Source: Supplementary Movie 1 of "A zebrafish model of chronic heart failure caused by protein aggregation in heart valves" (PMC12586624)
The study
The authors made a transgenic zebrafish line, called tomato, carrying the red fluorescent protein DsRed under a tph2 (tryptophan hydroxylase 2) promoter intended for serotonergic neurons. They compare the hearts of tomato fish with those of DsRed-negative wild-type fish at several ages. All fish are on the transparent casper background.

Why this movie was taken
It is one of four movies of living fish at 14 days post-fertilization: wild type and tomato, each under brightfield and under RFP fluorescence. This one is the wild-type fish under brightfield, so no marker is shown and colours are those of the fish and the illumination. It is a single view, with a round field against a dark surround. The fluorescence movie of the wild type is a separate file. Frame interval, playback speed, scale and whether this fish was anaesthetised are not stated; no clock or scale bar is visible in the first and last frames.

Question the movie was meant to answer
What do the heart region and its motion look like in a wild-type fish at this age under brightfield, as a reference for the other three movies?

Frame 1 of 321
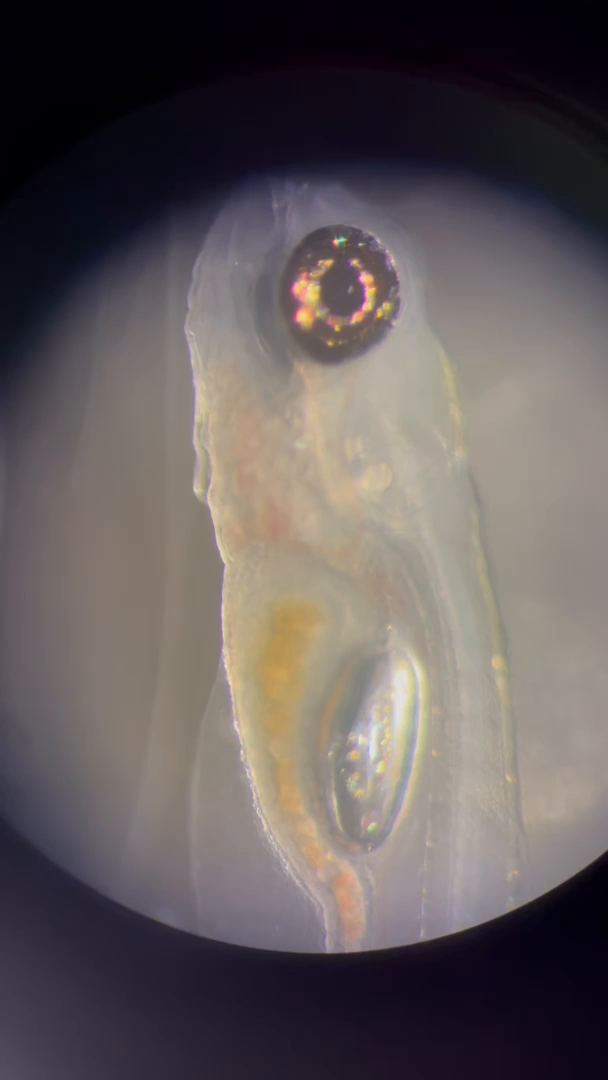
A two-week zebrafish larva drives its circulation with a heart lying low in the throat, behind the gills and just ahead of the liver and gut. In zebrafish generally, blood returns through the sinus venosus to the atrium, passes to the ventricle, and leaves through the elastic bulbus arteriosus for the gills, where it picks up oxygen before reaching the body. Pacemaker cells near the sinus venosus set the rhythm, and autonomic nerves adjust it.

Casper fish lack body melanophores and most iridophores, so the organs show through the body wall, while the retinal pigment epithelium still darkens the eye and a patchy reflective ring remains in the iris. Haemoglobin gives the unlabelled contrast here: a diffuse flush marks the gill and heart region, strongest just in front of the abdominal boundary, where the ventricle or atrium probably lies. The chambers cannot be separated.

The larva has an inflated swim bladder and a gut with tinted contents, probably food or bile, as expected of a fish past yolk feeding. This DsRed-negative animal provides the reference for heart appearance and motion in tomato fish. One frame cannot show whether the heart is contracting or filling, or how fast it beats.

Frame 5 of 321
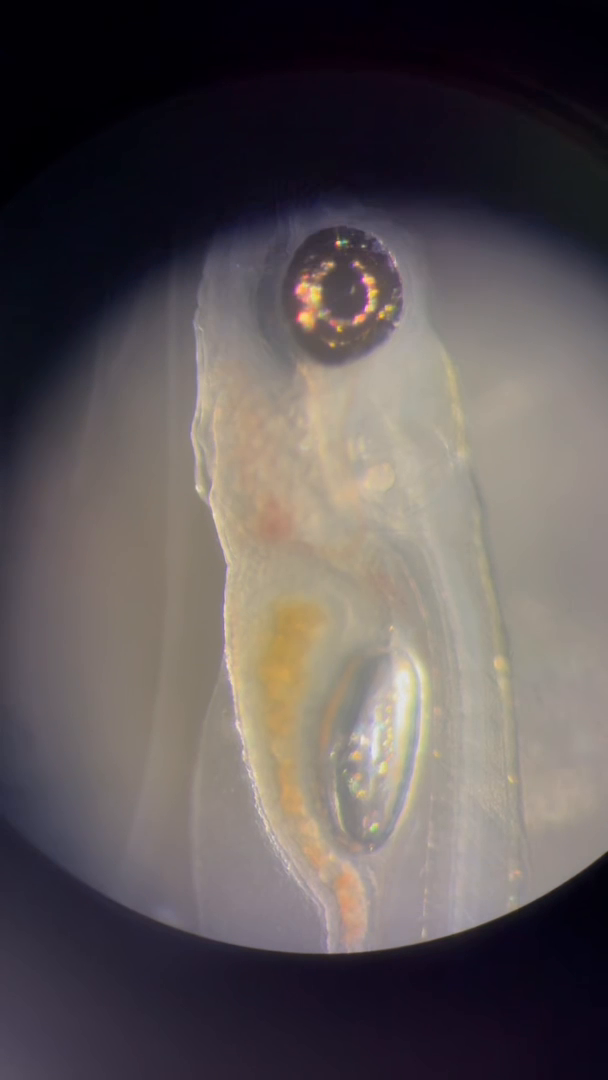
The larva probably makes a small breathing movement here. The floor of its mouth below the eye draws slightly inward, while the thin membrane beneath the gills bulges gently outward along the throat. In teleosts generally, jaw and hyoid muscles compress the mouth cavity and push water across the gills into the chambers under the gill covers, so this opposite motion would fit the expiratory phase. The head also shifts slightly relative to the nearly still swim bladder, so part of the change may be tilt. Shadow spreads over the snout, so mouth closure cannot be judged.

Just ahead of the abdomen, the blood-rich patch looks a little more compact than before. A chamber emptying, or blood passing to its neighbour, could do this, but the change is too slight to assign to systole or diastole. No complete heartbeat can be followed yet.

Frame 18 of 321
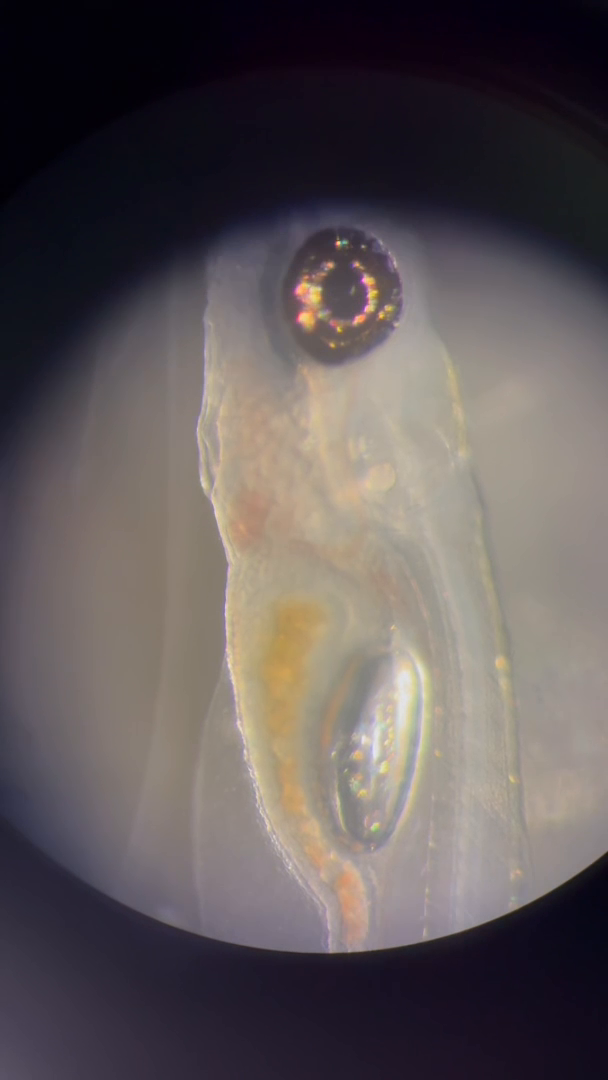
The larva's heart is passing blood between its two chambers. The haemoglobin-rich patch was compact and deeper in the body at first, then shifted toward the throat surface, became diffuse, returned to the deep site, and has now moved to the surface side again. The eye and swim bladder barely move, so this is not drift of the whole fish. In zebrafish of this age the atrium lies dorsal to the ventricle, so the deep patch is probably the filled atrium and the superficial one the ventricle filling as the atrium contracts. The chamber walls and valve remain unresolved. The two superficial phases are about ten frames apart, a plausible single beat, though no rate in beats per minute follows without the frame interval.

The compact patch I hesitated over earlier now fits atrial filling. Meanwhile the mouth floor and gill membrane draw inward together, more slowly than the heartbeat, as in gradual throat compression; no full breath is seen.

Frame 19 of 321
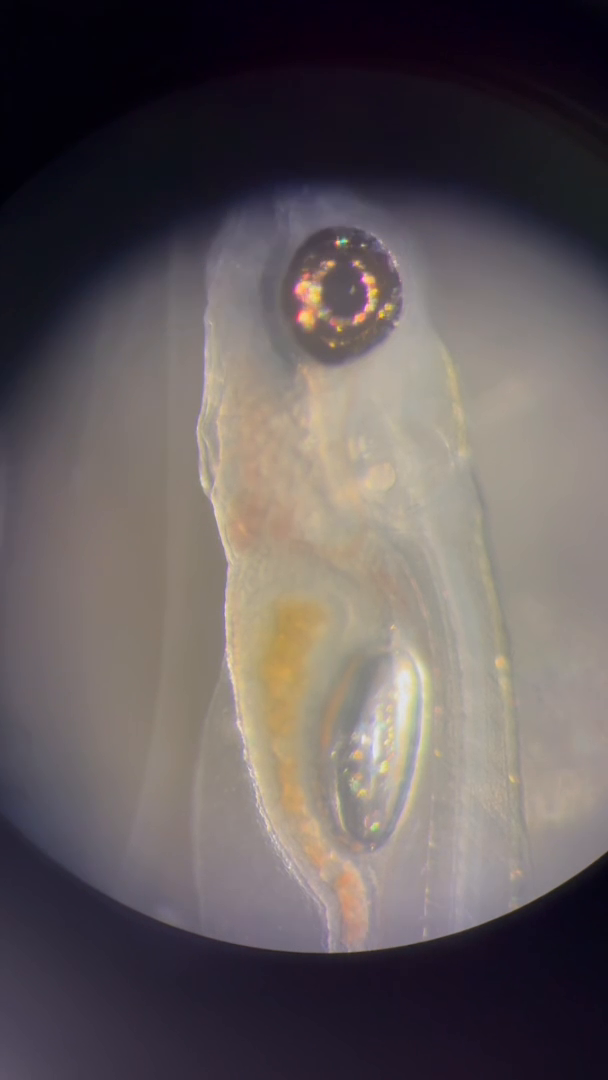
The ventricle has probably begun to empty. The compact, haemoglobin-rich patch near the throat surface has lost part of its depth of colour within a single frame, leaving a paler flush that spreads deeper along the front of the abdomen. The lighting over the head changed too, but the gut contents keep their tint and the eye and swim bladder hold still, so a local shift of blood is the better reading. Ventricular systole would drive blood into the bulbus arteriosus and gills while the deeper atrium starts to refill. A small area just in front of the ventricle, toward the gills, begins to redden as the superficial patch fades, and it does so relative to the neighbouring body wall, so blood entering the outflow tract explains it better than the lighting. The tract's wall is not resolved. An out-of-plane twist of the beating heart could also contribute.

The throat membrane and mouth floor keep their outline, so this change is cardiac rather than respiratory. The snout is visible again only because the shadow has receded, and whether the mouth is open still cannot be judged.

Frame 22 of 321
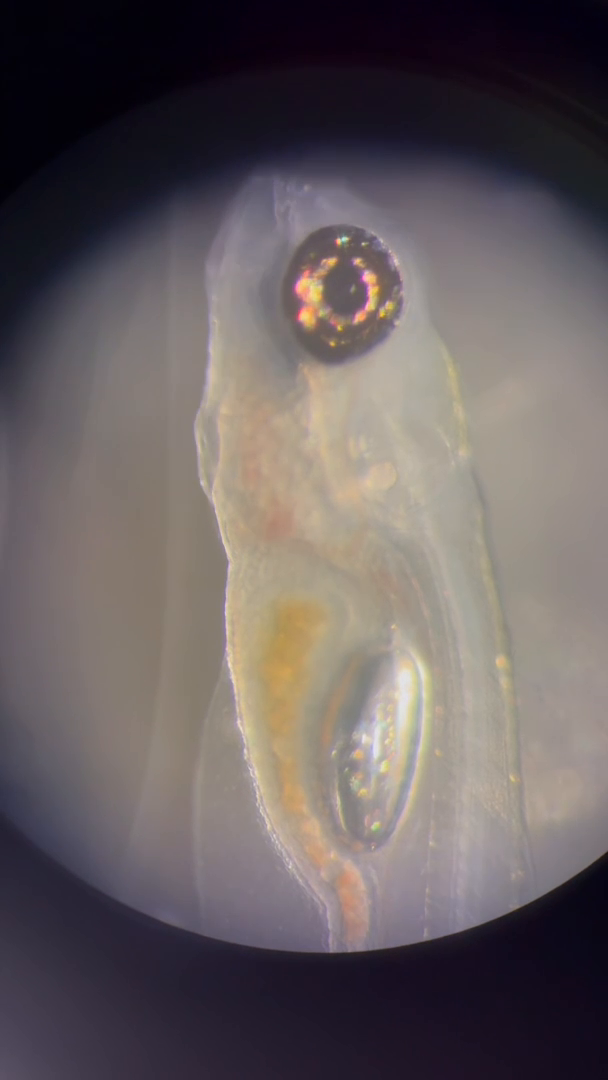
The atrium is probably refilling as the ventricle finishes emptying. The haemoglobin-rich flush has withdrawn from the throat surface and gathered into a small, compact patch deeper in the body, just ahead of the abdomen. The surface side empties over about two frames, and the deep patch then holds its place and grows better defined, as expected if blood returning through the sinus venosus collects in a relaxed atrium. The surface side stays pale, so the ventricle has not visibly begun to refill. This return to the deep site supports the alternation seen earlier, and the still eye and swim bladder argue against drift, although heart rotation could add to the apparent movement.

A rosy streak also stands out just in front of the ventricle, toward the gills. It strengthens as the ventricle pales and reddens relative to the neighbouring body wall, so it is probably ejected blood filling the outflow tract. In fish generally the first part of that tract is the elastic bulbus arteriosus, which protects the gill capillaries from the systolic pulse (PMC8596013).

No breath accompanies most of this beat. At frame 22, however, the mouth floor tucks inward by a small abrupt step and the gill membrane stands off the throat as a smooth bow, perhaps a last squeeze before the larva breathes in.

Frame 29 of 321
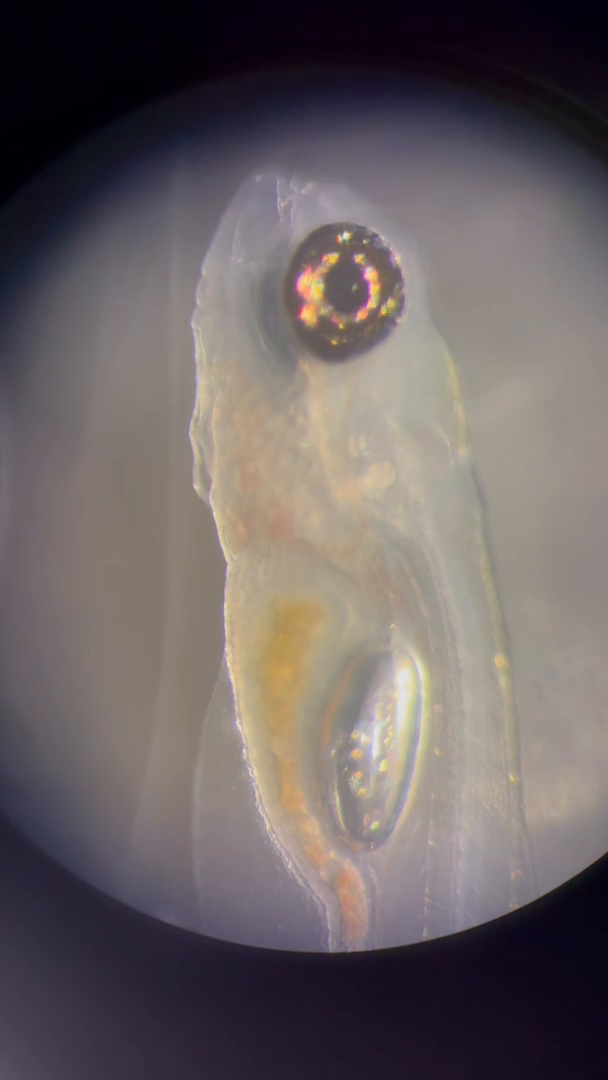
The heart completes another beat while the larva takes a breath in and starts to breathe out. The deep, compact pool of blood, probably the filled atrium, holds for about two frames, then spreads toward the throat and is strongest near its surface at frames 26 to 27, as expected if atrial contraction fills the ventricle. By frames 28 and 29 that superficial patch has paled into a diffuse flush reaching deeper again, fitting ventricular ejection with early atrial refilling. The superficial filling comes about eight or nine frames after the last, close to the earlier ten, so the rhythm looks roughly regular at this sampling.

Meanwhile the gill membrane is drawn flat onto the throat at frames 23 and 24, the jaw tips part, and the mouth floor swings outward below the eye, fullest at 25 to 26. In teleosts generally, lowering the hyoid expands the mouth cavity and draws water in, while the membrane closes the rear exit. By frame 26 the membrane's rear edge has lifted off and the jaw has closed, and by 29 the floor is drawing back in. Water is therefore probably leaving past the gills already. Breathing appears slower than the heartbeat.

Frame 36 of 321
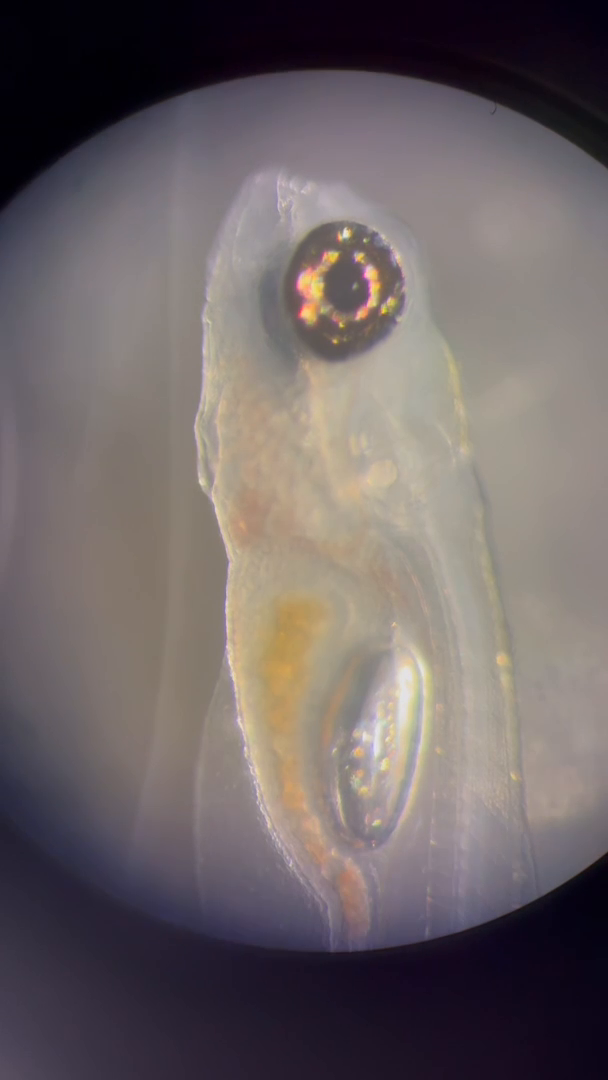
The heart cycles once more while the larva begins slowly squeezing its throat. The diffuse flush seen at ventricular ejection gathers into a compact deep pool by frames 31 to 33, probably the refilled atrium, then spreads toward the throat by frame 34 and settles as a distinct patch near its surface in frames 35 and 36. That fits atrial contraction loading the ventricle, which now looks filled and has not visibly emptied. This superficial filling comes about eight or nine frames after the last, so the rhythm remains roughly regular, with chamber walls still unresolved.

Across the same beat, the lowered mouth floor draws back toward the eye, fastest at first and then levelling off, and the gill membrane moves inward with it. Both cavities are probably shrinking together to push water across and out past the gills. Compression is more gradual than the preceding expansion, and it spans about a whole heartbeat, which supports breathing being the slower rhythm. Water flow itself is not visible.

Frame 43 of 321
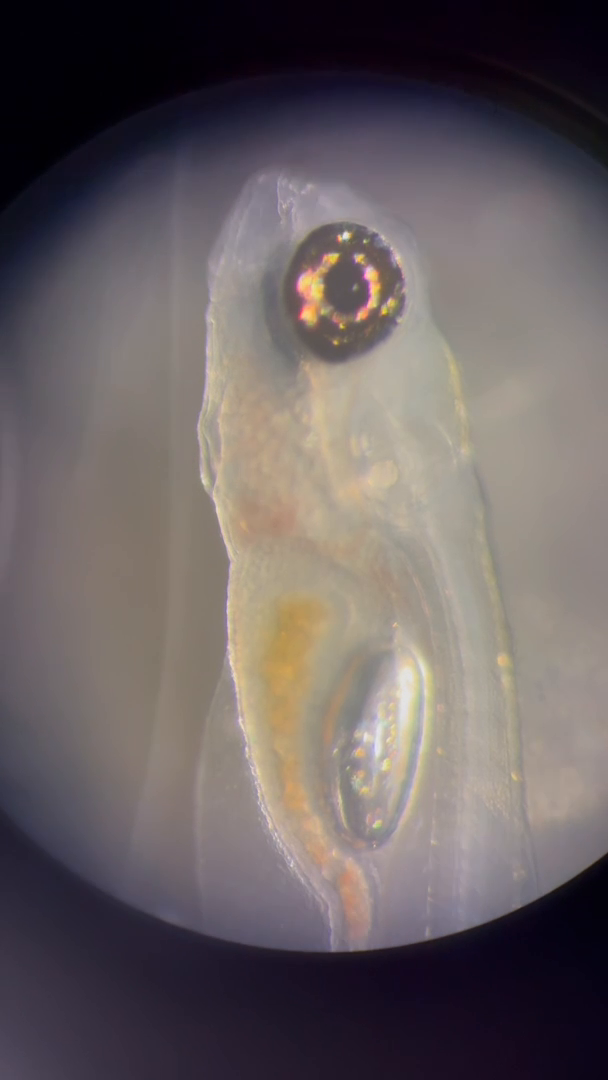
The ventricle ejects and the atrium refills, completing the part of the beat that was still pending. The haemoglobin-rich patch near the throat surface pales into a diffuse flush by frame 37, then the blood signal gathers deeper over the next few frames. It forms a compact pool just ahead of the abdomen in frames 41 and 42, probably venous blood filling the relaxed atrium. By frame 43 that pool has loosened and spread toward the throat, so atrial contraction is probably starting to load the ventricle, although no distinct superficial patch has formed yet. Dispersal is quick and deep pooling more gradual, as in the previous cycles, which keeps the rhythm looking regular. Heart rotation could still add to the apparent shift.

The mouth floor and gill membrane creep only slightly further inward, so the throat compression is levelling off, with no new breath in. The heart therefore goes through most of a cycle while the breathing apparatus stays nearly still, further separating the two rhythms.

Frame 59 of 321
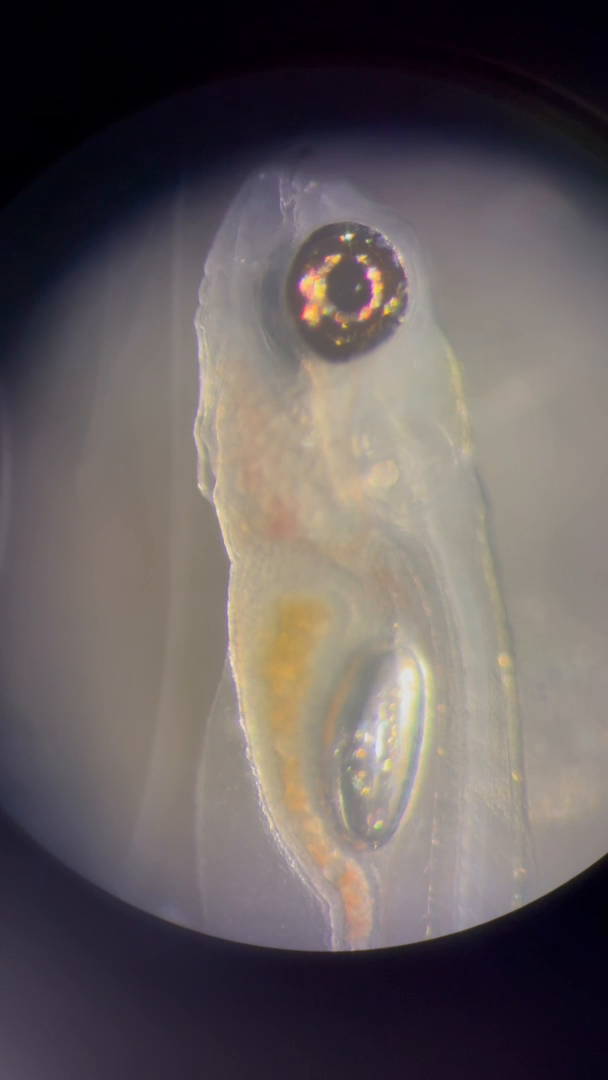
The larva takes its second clear breath while the heart keeps beating. The throat stays compressed until about frame 52. At 53 the jaw tips part and the rear edge of the gill membrane closes onto the throat, and by 54 the lower jaw has swung away from the upper jaw, visibly widening the mouth cleft, as the mouth floor moves outward. The membrane now lies flat, which would help seal the rear exit, so that expansion draws water in through the mouth. By frame 56 the jaws have closed again while the mouth floor is at its fullest. By frame 59 the floor is retracting and the membrane bulges outward, probably as water is pushed out past the gills.

Blood gathers near the throat surface around frame 46, pools deep at 48 to 52, returns to the surface at 54 to 56, and is compact and deep again at 59. This continues the probable ventricular and atrial filling sequence. The two breaths start about 30 frames apart, at 23 and 53, against nine to ten per beat, so the heart beat three times in that breathing cycle.

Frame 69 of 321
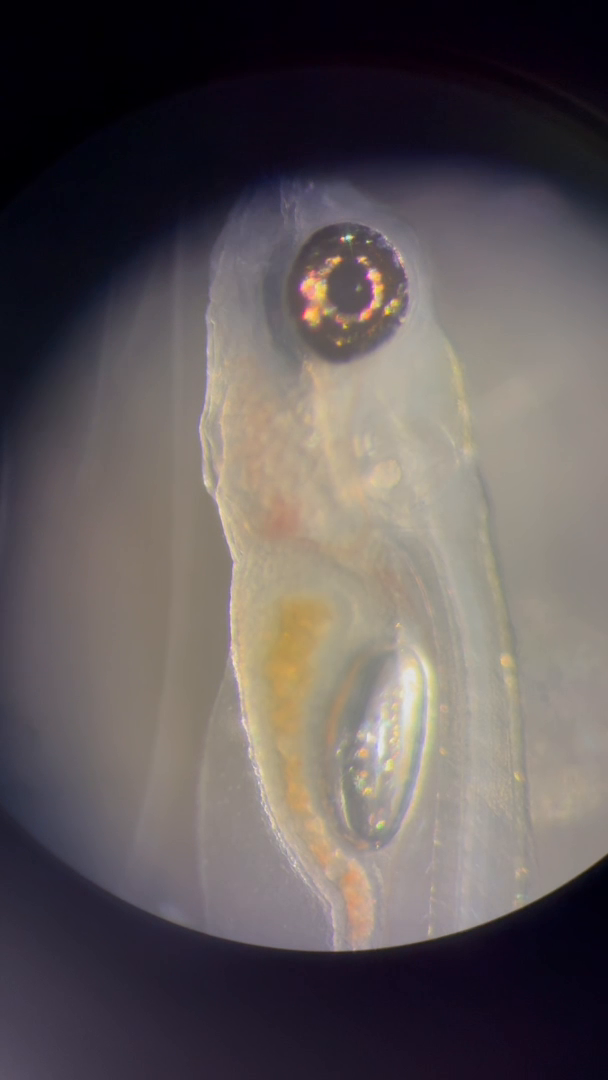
The heart completes one more beat while the larva finishes breathing out. The deep, haemoglobin-rich pool, probably the filled atrium, persists to about frame 61. It then loosens and moves toward the throat surface over frames 62 to 64, as expected if atrial contraction loads the ventricle. By frame 66 the flush is diffuse, fitting ventricular ejection, and by frames 67 to 69 the blood has gathered deep again as the atrium probably refills. Deep pool to deep pool takes about eight to ten frames, so the beat keeps its earlier pace, with the eye and swim bladder holding still.

The mouth floor draws inward toward the eye, fastest before about frame 62 and then more slowly, and the bulge of the gill membrane subsides with it. The membrane was probably pushed out by water at the start of expiration, and it falls back as the gill chamber empties. Neither the mouth floor nor the membrane has begun to re-expand, so a third breath has not started.

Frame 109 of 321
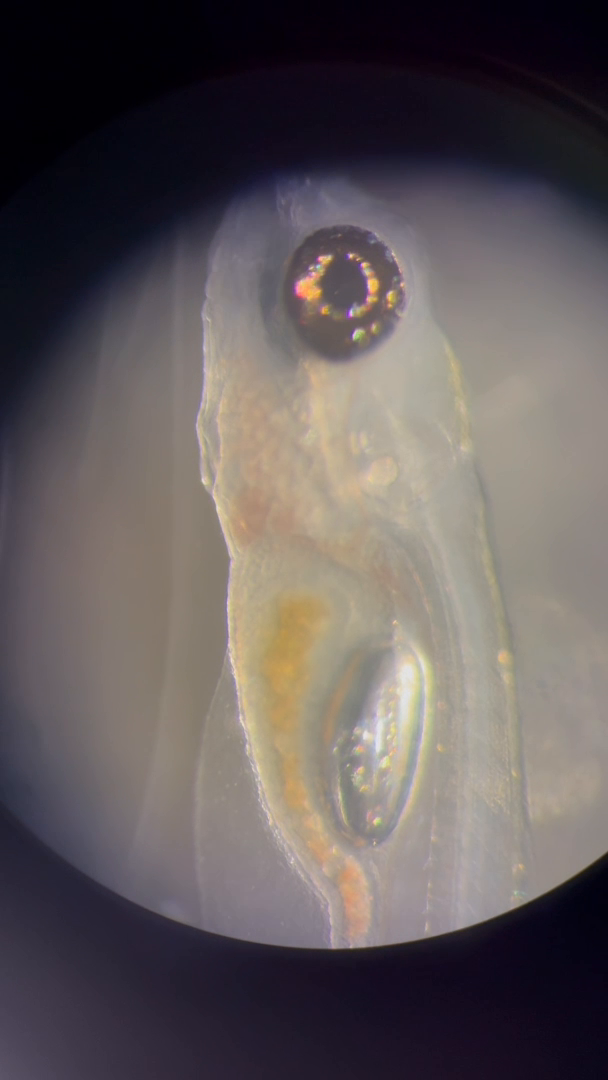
The larva turns its eye and takes two breaths while its heart keeps an even beat. Between frames 77 and 78 the iris's reflective ring changes arrangement in a single step: a bright patch on the snout side disappears, others appear toward the lower rear edge, and the new pattern persists to frame 109. Extraocular muscles probably rotated the eye and held it, as in the rapid gaze shifts known from zebrafish larvae. The head and trunk jolt sideways slightly in the same frame, and the swim bladder's highlights also change a little, so a small body roll probably contributes.

Almost at once, at 79, the gill membrane's rear edge closes, and the mouth floor swings outward to a peak near 81. This breath starts about 26 frames after the second. The floor then retracts, and another breath starts at 95 to 96, only about 16 frames later. Here the jaw tips part, the membrane lies flat, and the floor is fullest at 98 before easing back to 109. Breathing is therefore uneven, and the heart beats only about twice in the shorter cycle.

Blood reaches the throat surface near frames 73, 82, 90, 99 and 108 and pools deep between them, so the ventricle fills about every nine frames. The beat does not visibly change around the eye movement.

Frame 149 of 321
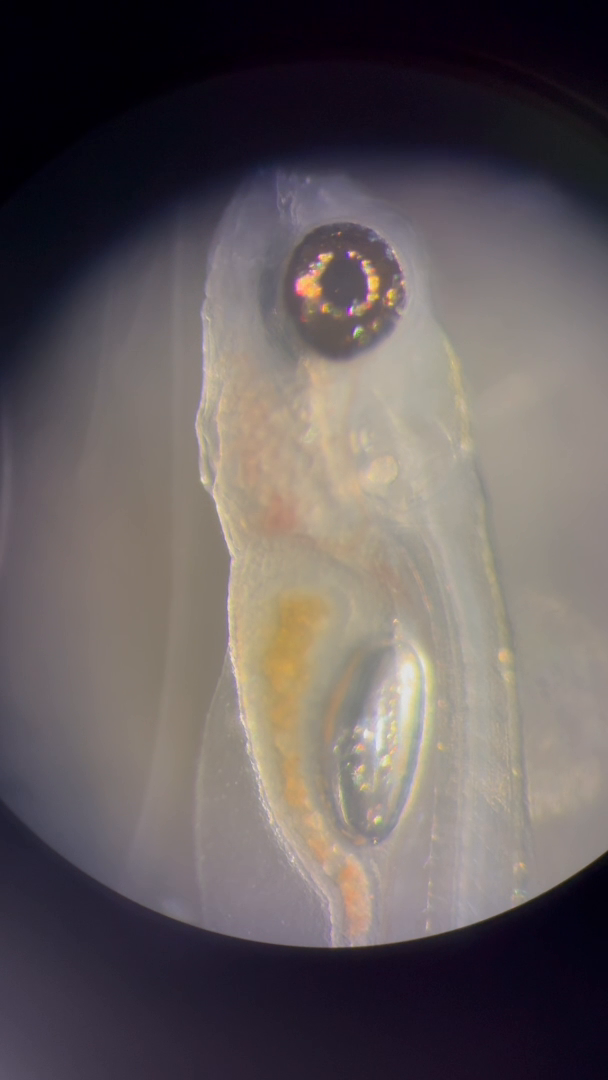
The larva keeps pumping water across its gills, and its breaths remain unevenly spaced. At frame 120 the gill membrane's rear edge closes and the jaw tips begin to part; the membrane lies flat by 121 and the mouth floor is fullest at 122 to 123. By 125 to 129 the floor is retracting and the membrane bulges outward, as expected when water is pushed out. Another breath starts at 136 and fills the mouth cavity by 138 to 139. The membrane bulges again by 142, and both subside by 149. The first of these breaths starts about 25 frames after the previous one and the second only 16 frames later, so long and short cycles alternate, with about three and then two heartbeats in each.

The heart's blood signal reaches the throat surface near frames 117, 126, 136 and 144 and lies compact and deep near 114, 123, 132 and 142. This supports continuing ventricular and atrial filling at about nine frames per beat, with no matching change as the breathing interval shortens. The iris pattern hardly changes, so the eye holds its new gaze.

